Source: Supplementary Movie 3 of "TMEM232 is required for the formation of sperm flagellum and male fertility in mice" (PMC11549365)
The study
The authors use CRISPR-Cas9 to make mice lacking Tmem232, a gene expressed mainly in the testis, and compare sperm number, movement, structure and protein content between knockout (Tmem232-/-) and wild-type (Tmem232+/+) males.

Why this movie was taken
It is one of a pair (Movies 3 and 4) comparing the flagella of the two genotypes after 10 min of incubation under capacitating conditions. The order in the text suggests that this one is the wild type, Tmem232+/+, but the caption gives only the movie number and no label in the frames confirms the genotype. The sperm come from the caudal epididymis of adult mice. The image is a single grey-scale field of transmitted light with many sperm, some out of focus; there is no fluorescent marker. About 255 distinct frames; the frame interval, total time and scale are not given, and no clock or scale bar is visible.

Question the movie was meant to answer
After incubation under capacitating conditions, do the sperm in this sample move, and what do their flagella do?

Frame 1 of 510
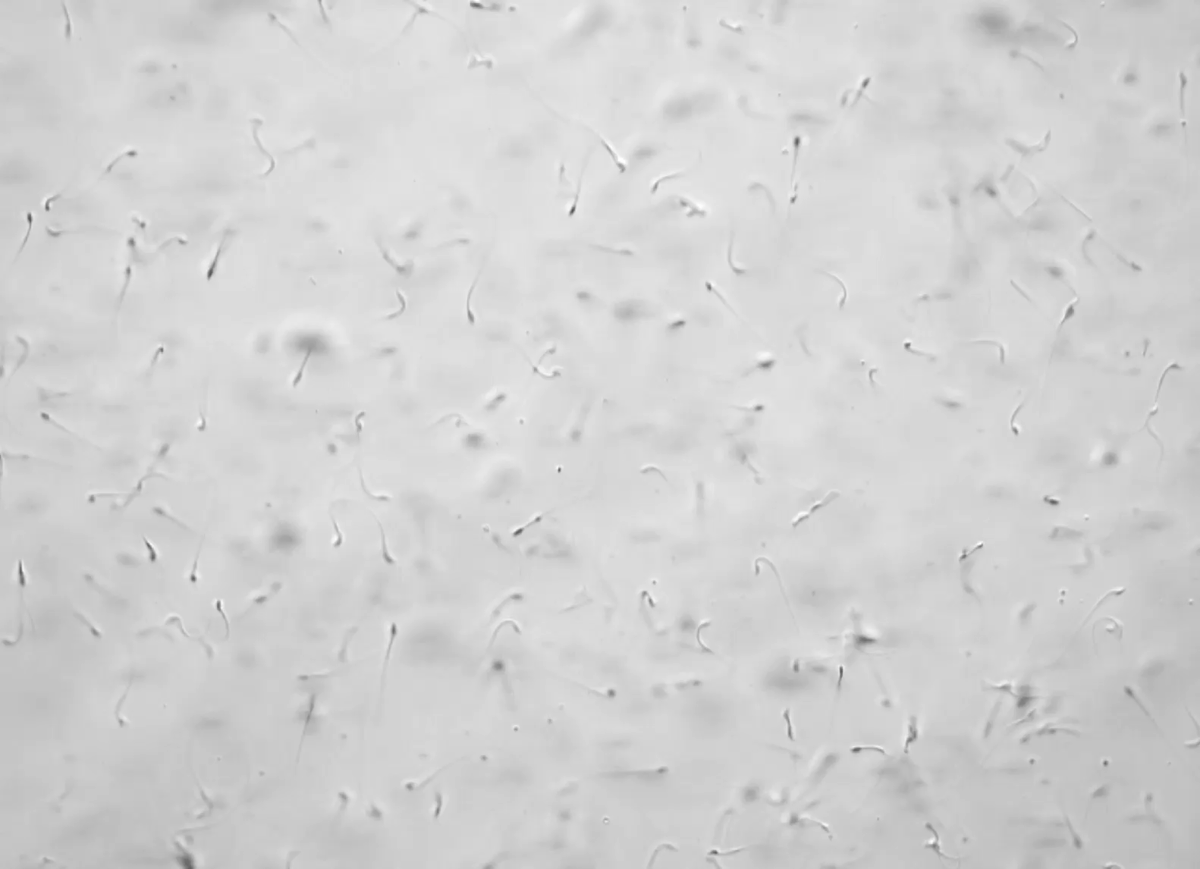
These are mouse sperm from the cauda epididymis, where they are stored mature but quiet. Each has a small head carrying the DNA, a midpiece wrapped in mitochondria, and a long flagellum built around the axoneme. There, dynein motors burn ATP to slide microtubule doublets past one another, and because the doublets are anchored, sliding becomes bending. In capacitating medium, bicarbonate is known to raise cAMP and activate PKA within minutes, quickening the beat; calcium entering through CatSper later supports the deep, asymmetric bends of hyperactivation. Ten minutes is early in that programme. The experiment asks whether this machinery works in this sample, probably the wild type, although nothing in the frame confirms the genotype.

The sperm are mostly separate and spread through a fairly deep layer of fluid, since many are blurred above or below focus. Their flagella hold very different shapes: some nearly straight, others in open arcs, S-curves or tight hooks near the head. Such variety is what unsynchronised beating cells would show, but stiff or permanently bent tails could look the same in one instant, and flagella tilted out of focus appear shortened. Motility is therefore still undecided; the test is whether individual bends change, reverse and carry the heads forward.

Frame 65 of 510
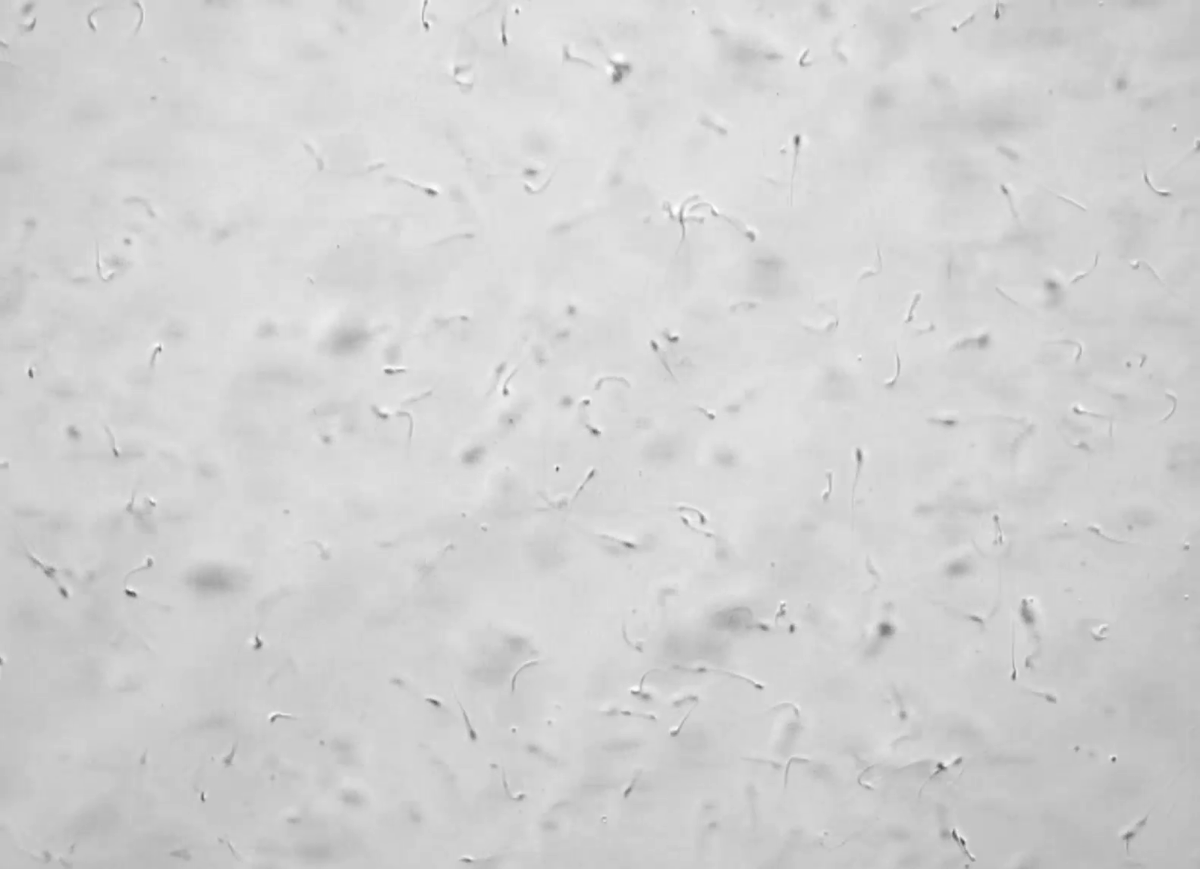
Most of these sperm are swimming, so their axonemes are working: dynein-driven sliding is being turned into bends that push the cells through the fluid. Almost none of the in-focus cells from the earlier view keep their place, and cells with other headings and tail shapes now occupy the field. Bulk flow cannot explain this, because small specks stay put and a few sperm do too, including one in the upper part of the field whose tail remains almost straight. That cell is probably dead, inactive or stuck to the glass, and it serves as an internal reference for the moving ones. The large blurred bodies, lying outside the focal plane, only creep, perhaps stirred by the swimmers.

This answers the doubt in the first note: stiff, inert tails could not produce such turnover. Followed frame by frame, several fast swimmers hold nearly straight paths and cover about one visible length (head plus the easily seen front of the flagellum) in seven or eight frames. In one of them the front end hooks and straightens every few frames as it advances, so its bends are reversible. This is progressive motility; it fits a wild-type sample but does not prove the genotype, and too few cells have been followed to judge hyperactivation.

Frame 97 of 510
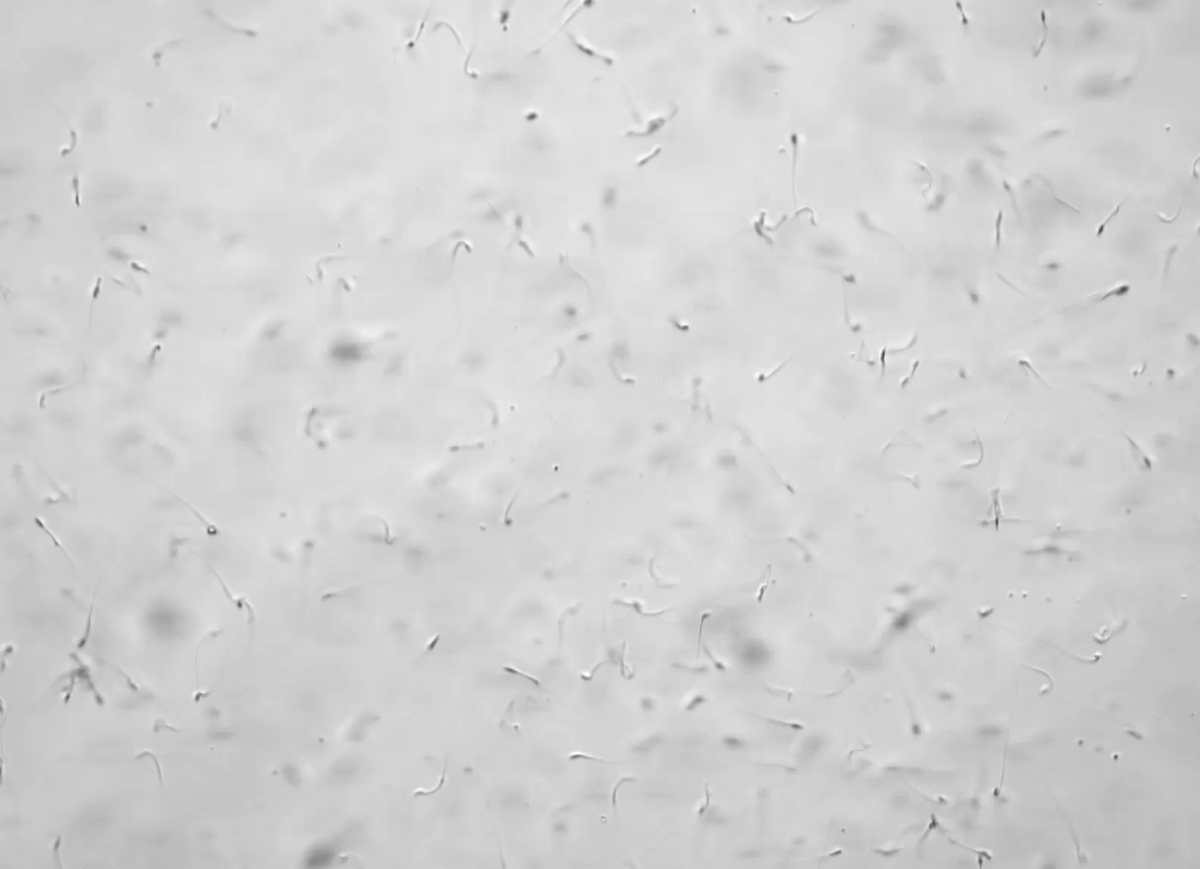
The sperm keep swimming vigorously, and the interval shows what happens when their thrust is not free to carry a single cell forward. Most separate cells again leave their places and are replaced by others with different bends, so motility is sustained. In contrast, a small group of sperm in the upper middle advances slowly toward the stationary, straight-tailed cell and now lies beside its flagellum. The group's outline changes as it goes, so some members are probably beating while stuck or tangled together, their pushes partly cancelling. A second group above it also shifts slowly. Drift could contribute, but nearby fixed specks and the straight cell rule out a simple shift of the field.

A sharply hooked cell near the centre also barely moves or changes shape for most of the interval, so it is probably inactive or attached. Immobile cells are therefore a visible minority. Whether the swimmers are hyperactivated remains undecided: flagella can be followed from frame to frame, but too few cells have been followed to say what most of them do.

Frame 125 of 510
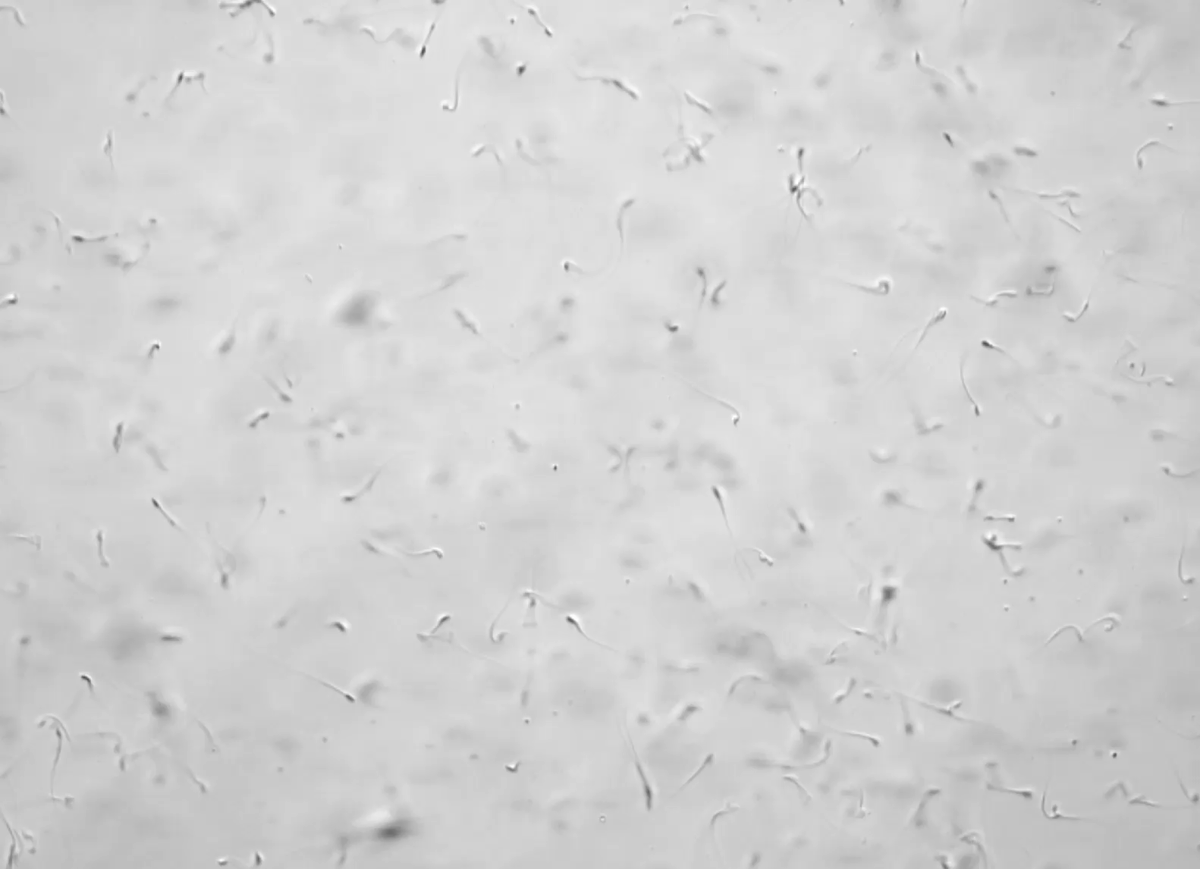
The free sperm keep swimming, with no sign that their energy supply is flagging: almost every separate cell has been replaced by another at a different heading. The new information is about cells that swim while joined. A star-shaped clump of several sperm near the left edge loses its crisp outline, moves more than one visible sperm length toward mid-field and becomes a dark blur, probably because its beating members turn and drive it out of the focal plane while some cells leave. Some of the large creeping blurs may therefore be sperm clumps moving themselves, rather than debris merely stirred by swimmers, as I first suggested.

The tangled group works its way along the straight-tailed cell almost to its head, its stout arms leading and thin flagella trailing, and that cell now shifts slightly while fixed specks do not. It is probably inactive but loosely held and being pulled, so it is no longer a strict reference. A small hooked cell at the left stays in place with its bend unchanged, as an inactive or attached sperm would. None of this establishes hyperactivation.

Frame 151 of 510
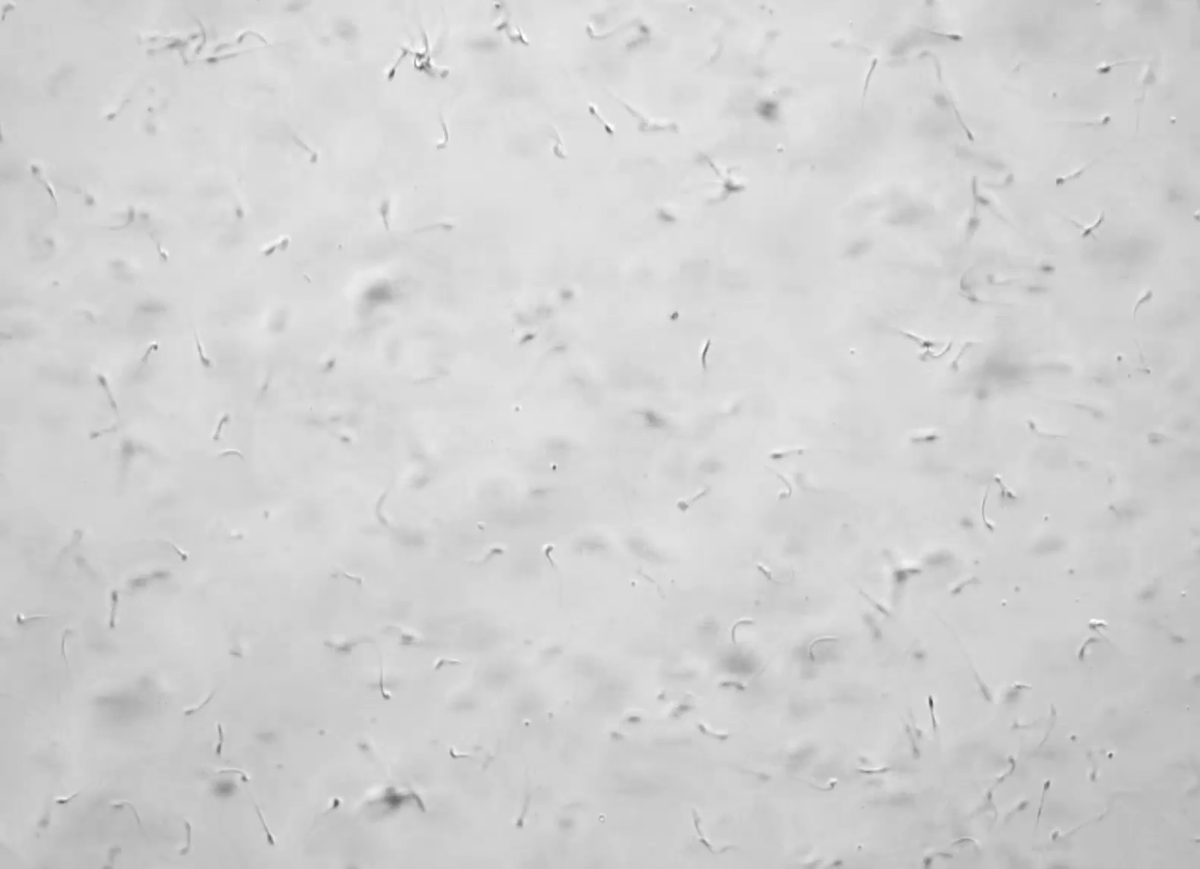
The sperm group that reached the straight-tailed cell appears to carry it off, which shows that joined cells can pull a load. The inactive cell's head merges with the group's leading end, group and cell leave the speck beside which the cell had rested from the start, and the whole softens from crisp outlines into a dark blur. This strengthens the idea that some blurs are sperm groups out of focus. The looser group beside it keeps changing its arrangement as it shifts, so its members are probably still beating.

One slower swimmer right of centre moves head first with its tail trailing, gaining less than about one body length. Its front end hooks and straightens at least twice, so dynein-driven sliding is producing reversible bends rather than a locked curve. A freely progressing sperm in the left half arches and straightens every two to four frames as it goes, so bending and progress occur together. At the end the slower cell meets other sperm and lies tangled among them, perhaps the way some clumps form.

Most free cells are again replaced, whereas the small hooked sperm at the left stays put. These few beats do not show hyperactivation.

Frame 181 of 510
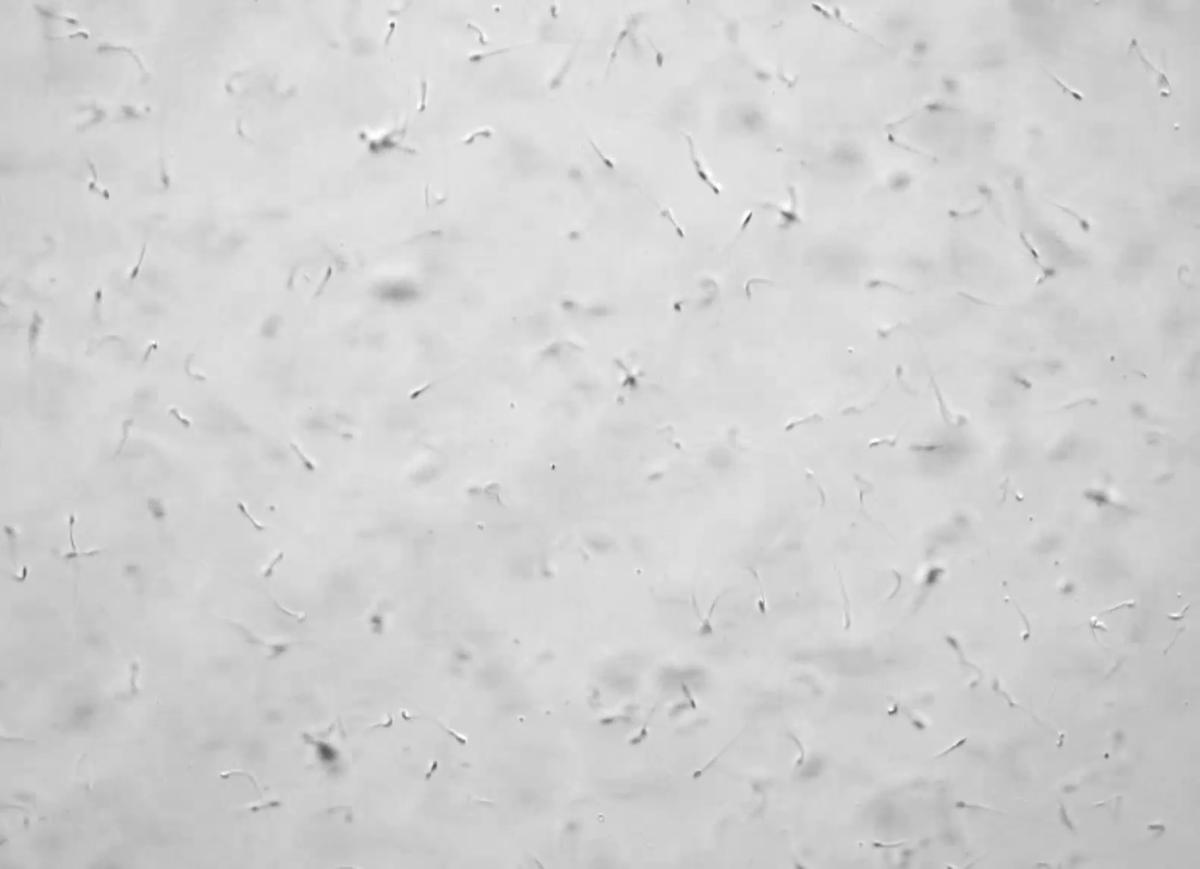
The free sperm keep swimming and trading places, while those in contact show that joining can be temporary. Right of centre, the tangle I suggested might be a clump forming opens out, its flagella swing into different angles, and by the end only a loose scatter of cells remains, one with a long, straight tail. Its members were probably crossing or briefly caught, and their own beating may have pulled them apart; this weakens the idea that such meetings build lasting clumps.

More compact groups persist and travel. The star-shaped group near the top moves steadily toward mid-field by about one visible sperm length, its projecting arms changing arrangement. Some arms end in a dark knob the size of a head, so they are probably heads with midpieces pointing outward. Near the centre, a soft blur sharpens into a radiating cluster, strengthening the view that some blurs are sperm groups outside focus. These groups drift in different directions, so their members' uneven thrust probably drives them, rather than one shared current.

The small hooked sperm at the left stays fixed. Hyperactivation remains undecided.

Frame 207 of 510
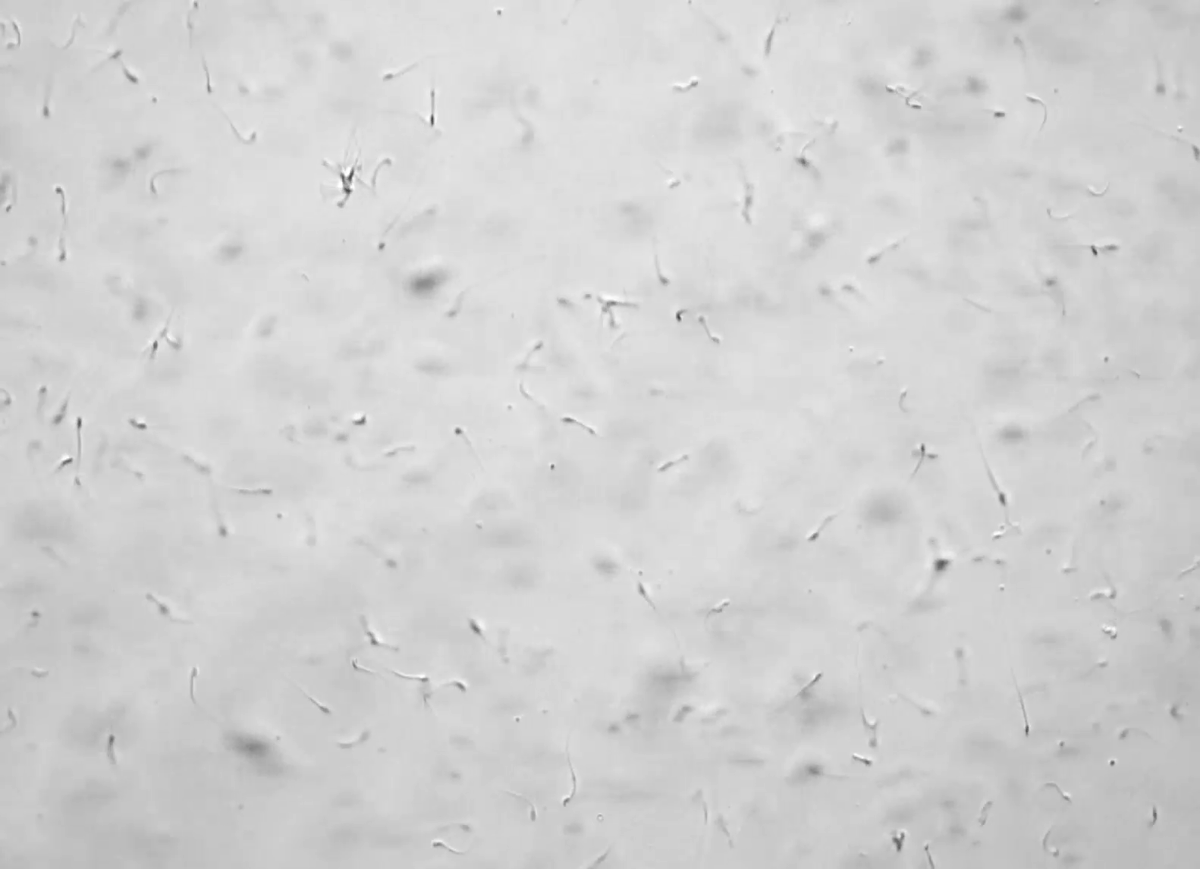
The sperm keep swimming, and two long-tailed cells at right show the beat that moves them. Each slides head first and looks straight at some moments, but between these its front part repeatedly curls into a deep hook and straightens again. In one the hooks return about every five or six frames while it gains nearly two visible lengths. Such a sperm is propelled by its own large, reversible bends and need not be carried by neighbours.

One slow cell in the lower left tilts one way, then the other, and back again while creeping a little over one visible body length. Dynein activity is probably switching between the two sides of its axoneme, the basis of a reversing beat, although rolling could add to the swing. Wide swinging with little progress would suit hyperactivation, but one cell cannot establish it.

The sperm groups diverge further: the central cluster climbs about a sperm length and opens out, the upper-left one turns and fans its arms, and a lower-left one drifts aside and blurs. This supports uneven thrust from their own beating members. Two faint flagella nearby stay fixed, which argues against bulk flow.

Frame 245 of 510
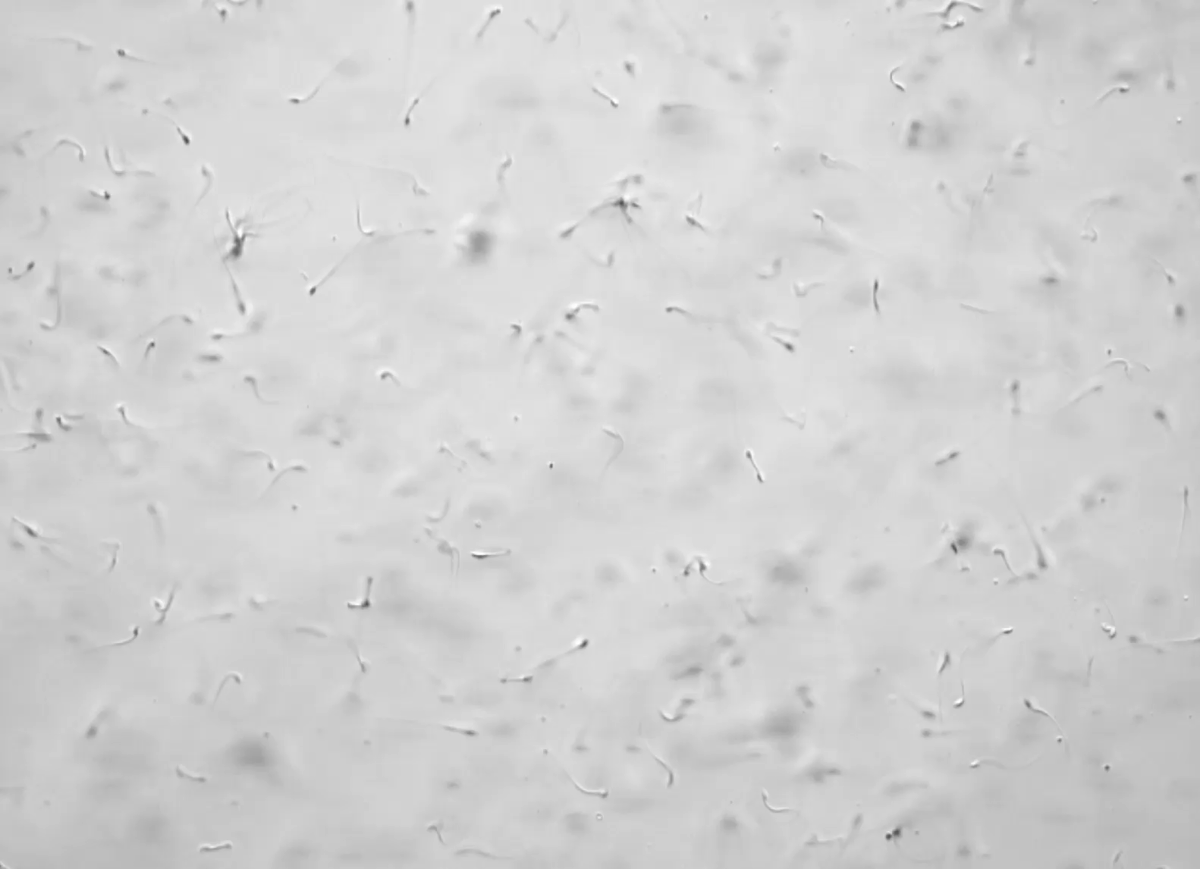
The sperm groups keep travelling as units, so the combined thrust of their members must stay unbalanced for the whole interval. The upper-left group moves more than one visible sperm length toward the left edge, quickly at first and then more slowly, turning and rearranging its projecting arms. The central group climbs steadily by about a sperm length and spreads into a radial star; several of its stout arms end in dark heads, while one or two thin flagella trail behind the hub. Its members therefore seem to be joined behind their heads. The dark blur between the groups turns and drifts the other way, to the right. Fixed faint flagella again argue against a common current. The large lower-left blur hardly moves, however, so not every blur need be a motile group.

One long-tailed sperm at right gains rather more than one visible length, still curling its front part into deep hooks and straightening it every few frames. Most of the hooks turn to the same side, as an asymmetric beat would, but its orientation cannot be tracked well enough to call it hyperactivated. A similar cell near the upper-left group also bends as it advances. Other free sperm still change places, so motility persists.

